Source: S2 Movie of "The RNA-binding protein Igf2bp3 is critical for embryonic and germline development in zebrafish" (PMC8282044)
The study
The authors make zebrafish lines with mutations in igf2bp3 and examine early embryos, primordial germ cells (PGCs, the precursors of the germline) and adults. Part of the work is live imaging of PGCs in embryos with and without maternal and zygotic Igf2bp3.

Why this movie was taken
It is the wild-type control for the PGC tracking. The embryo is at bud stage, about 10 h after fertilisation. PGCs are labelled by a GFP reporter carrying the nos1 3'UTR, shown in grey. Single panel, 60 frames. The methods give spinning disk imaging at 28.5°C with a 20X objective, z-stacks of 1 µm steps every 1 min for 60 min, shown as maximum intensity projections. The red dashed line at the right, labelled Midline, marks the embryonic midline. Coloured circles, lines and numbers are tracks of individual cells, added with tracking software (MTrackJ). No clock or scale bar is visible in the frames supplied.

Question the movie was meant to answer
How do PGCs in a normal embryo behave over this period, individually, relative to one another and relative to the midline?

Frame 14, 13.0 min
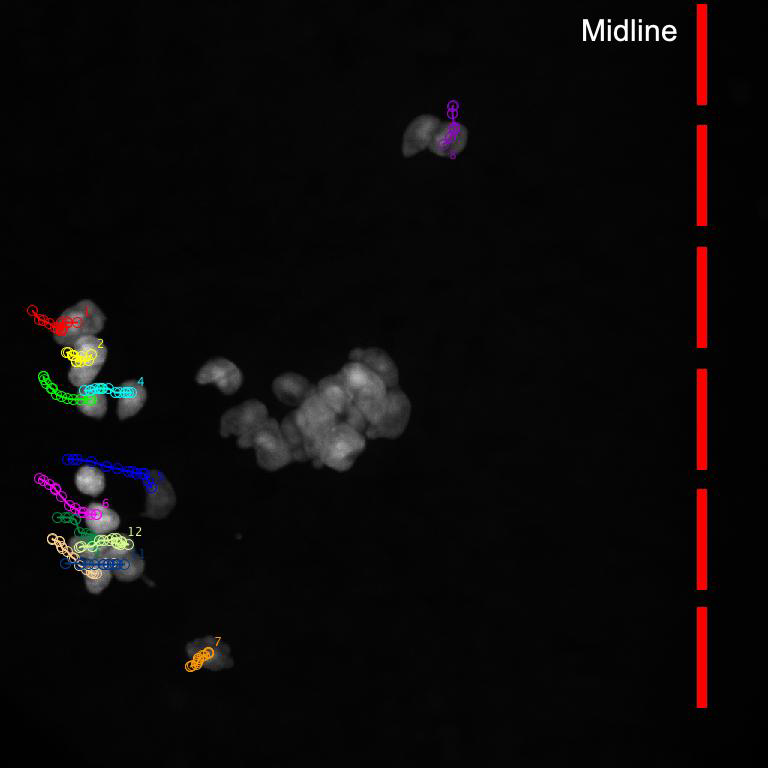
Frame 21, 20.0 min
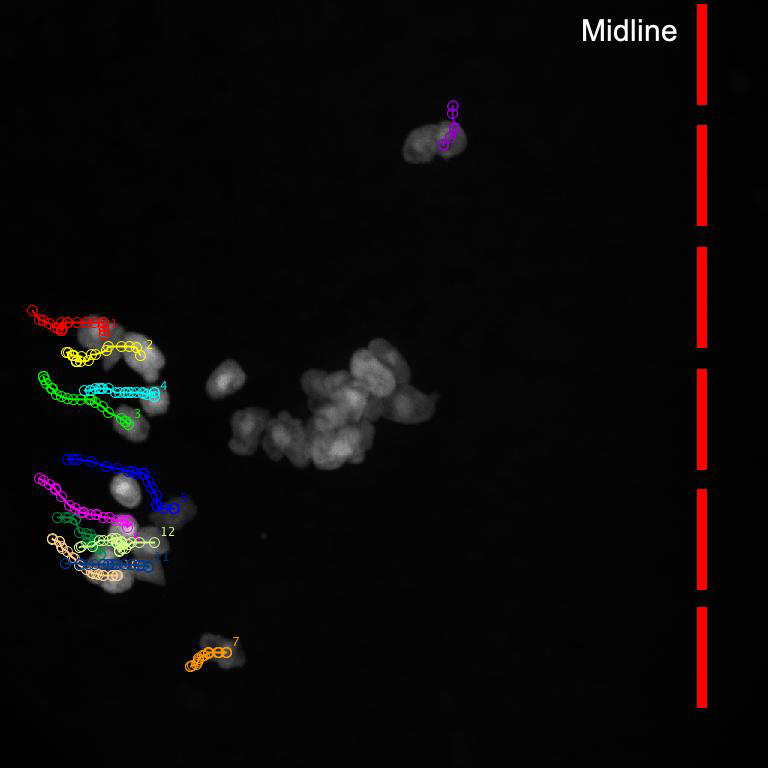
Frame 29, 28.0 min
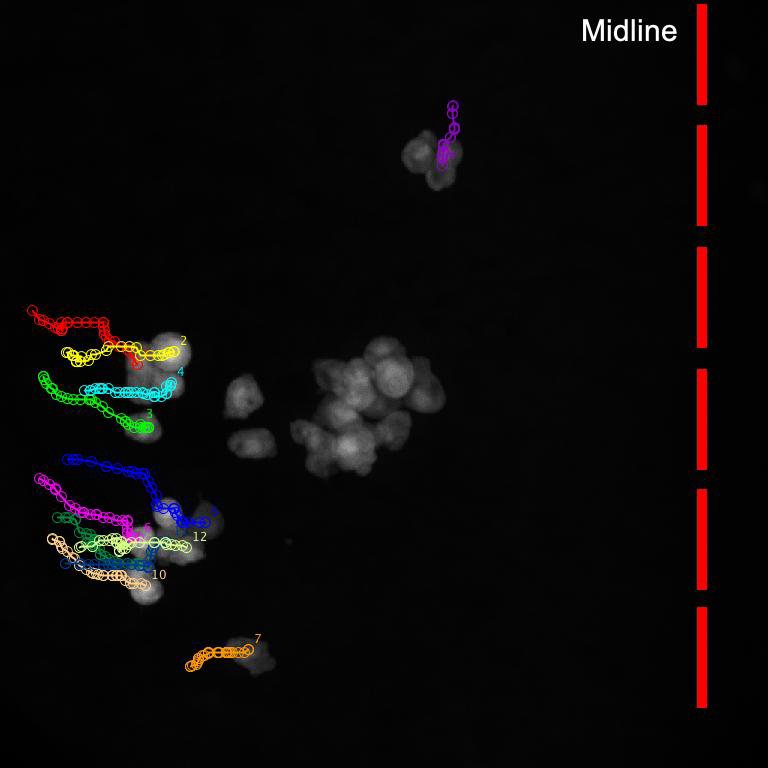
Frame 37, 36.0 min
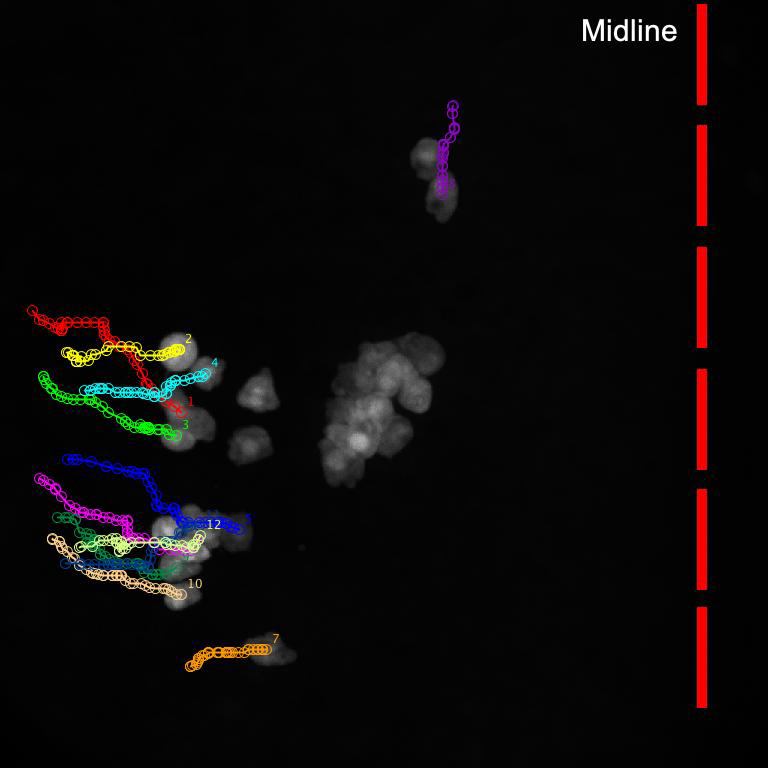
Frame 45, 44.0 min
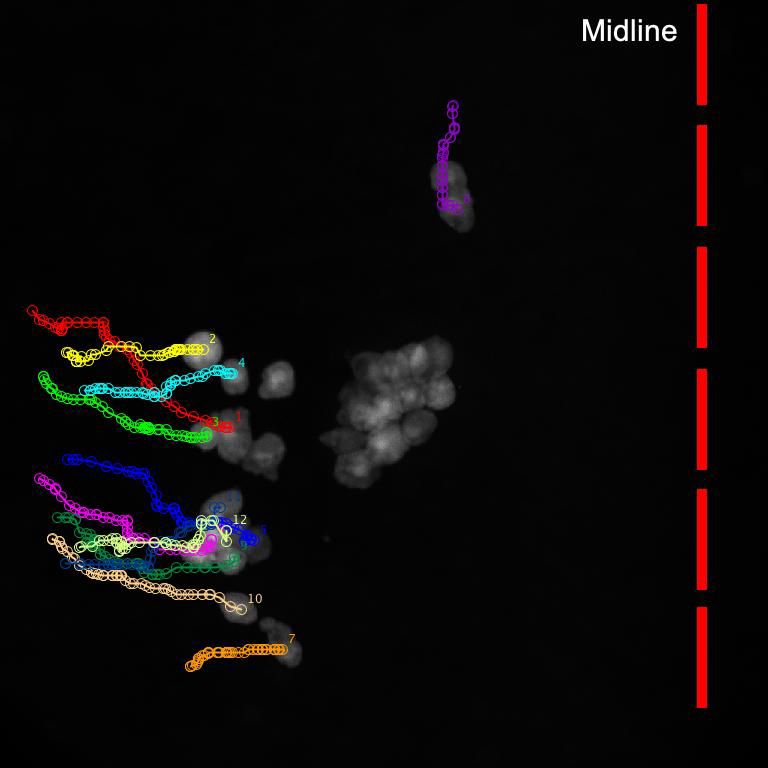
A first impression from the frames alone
PGCs at the same distance from the midline as the speck fail to keep up with it, so a medially declining flow alone does not explain the lag. My notes explained slow medial cells by convergence that weakens toward the midline. The first cell to leave the mass is at nearly the same mediolateral level as the speck around 13-20 min, yet advances only about a quarter as far. Cell 7 starts level with the speck on its other side and also ends well behind it. Meanwhile cell 2, farther lateral and a smooth sphere, keeps about the speck's pace at 28-44 min. The lagging cells may be crawling against the flow, holding onto a slower layer, or sitting in slower tissue at another depth or axial level. Active holding against the flow would mean that low displacement in these tracks is not the same as inactivity.

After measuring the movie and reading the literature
Inner germ cells lag the tissue around them
In one normal fish embryo, all five germ cells or groups measured nearer the midline moved toward it more slowly than the visible tissue beside them, typically at about half its speed, but whether they move themselves or sit in a slower, deeper layer was not tested.

The deciding tests could not be run: these are projections, so the depth of the tissue I tracked is unknown, and somatic cells touching the germ cells cannot be followed. What follows is a velocity difference, not proof of active movement.

At bud stage the trunk tissue converges on the midline. The first reader saw that a few germ cells fell behind a small speck at the same distance from the midline, and asked whether they resist the flow.

The speck is present in all 60 frames at about 2.9 pixels a minute. Cell A is level with it at frame 9 and gains about 61 pixels to its 107 by frame 45. A nearly stalls at frames 12-24, where the reader's "quarter" is fair, then resumes. Cell B stands still after separating, and cell 7 ends about 100 pixels behind.

One speck is a thin reference, so I tracked faint tissue texture in the same movie; an injected shift was recovered and shuffled frames gave little correlation. Flow does weaken toward the midline. Even so, 5 of 5 medial objects in this one embryo were slower than tissue beside them, in 23 of 23 time segments, commonly at about half its speed. The speck also trailed the texture, by 10-31%; 20 of 23 germ-cell segments lag more than the speck ever does, and three do not.

Six of the laterally placed tracked cells gained about as much as tissue over the hour, by a rougher measure; their pace was uneven, and cells 5 and 6 fell below tissue speed late. Four lateral tracks were not measured.

In the mutant movie S3, 4 of 4 medial objects lag and 3 of 3 lateral cells lead the tissue around them, with one neighbouring window reversed. That pattern would fit chemokine-guided gathering at an intermediate target, but this is inference from one mutant embryo.

A slower layer at germ-cell depth stays open: I found no clear second flow peak, yet two S3 specks moved slowly. Wild-type filopodia biased toward the midline also speak against cells crawling away from it.

The paper plots raw displacement, speed and straightness and calls the cells actively migrating; I found no correction for tissue movement. The nearest paper I opened, PMC10110502, already measures germ cells against somatic nuclei at an earlier stage. What is left as new is the medial lag at bud stage. For the medial cells counted here, raw displacement does not by itself tell activity from transport.

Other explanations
1. Slower tissue at germ-cell depth. For: projections only; germ cells described on top of the yolk layer, at later stages (PMC4837475); 2 of 23 linked S3 specks moved at only 1.1-1.4 px/min, nearer the midline than the germ cells; the cell 7 and S3 medial correlation profiles have a weak slow shoulder, possibly germ-cell haze. Against: one dominant peak at about 3.5-4.5 px/min in most windows; a slow layer would need a steeper gradient to let lateral S3 cells lead. Not excluded. About 0.4.

2. Passive lag from low adhesion, obstruction or ties within a cluster. For: the mass stays together. Against: A and B lag after leaving it; lateral cells keep pace. About 0.1.

3. Passive transport in a medially weakening flow alone. The flow does weaken, but tissue at the cells' own x is faster in 23 of 23 segments. Rejected for the visible tissue.

4. The speck is debris. It no longer carries the argument, because texture gives the same answer; but it lags the texture by 10-31% in 5 of 5 segments, so either it slips too or the texture speed is read somewhat high. That would shrink the lag, not remove it.

5. Drift or tracking error: controls passed. Under 0.05.

6. Active clinging against the flow, the reader's wording: a subset of the best explanation, untested, about 0.1.

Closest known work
Nearest, opened at passages: PMC10110502. Germ cells at 7-8 hpf were tracked relative to labelled somatic nuclei, and movies registered to correct gastrulation movement. Same: cell motion separated from tissue motion. What is left as new: the medial lag at bud stage (5 of 5 objects, one wild-type embryo), which I did not see in the passages read.

PMC8260996 (opened at passages): motile germ cells follow Cxcl12a to intermediate and final targets. Same: proposed mechanism. Differs: no comparison with tissue flow in the passages.

PMC4837475 (opened at passages): germ cells motile relative to each other and to neighbouring soma at 24-34 hpf. Differs: after arrival.

PMC12967139 (abstract opening only): loss of motility on arrival. Older work on intermediate targets, recalled from memory, was not found by the search and was not read.

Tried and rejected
Passive transport by a medially weakening flow: rejected for visible tissue. Whole-field drift: rejected. "A quarter as far" as a general figure: only about 13-20 min. Separate slow layer: no clear second peak, not excluded. Went against or weakened the reading: the speck lags texture in 5 of 5 segments and 3 of 23 germ-cell segments lag no more than it does; cells 5 and 6 slow late; one S3 window reverses; two slow S3 specks; midline-biased filopodia. Flow in the y=550 band at low x was discarded because overlays mask it. First colour-track script failed and was redone. Pixel size is not given, so no micrometre values are claimed.

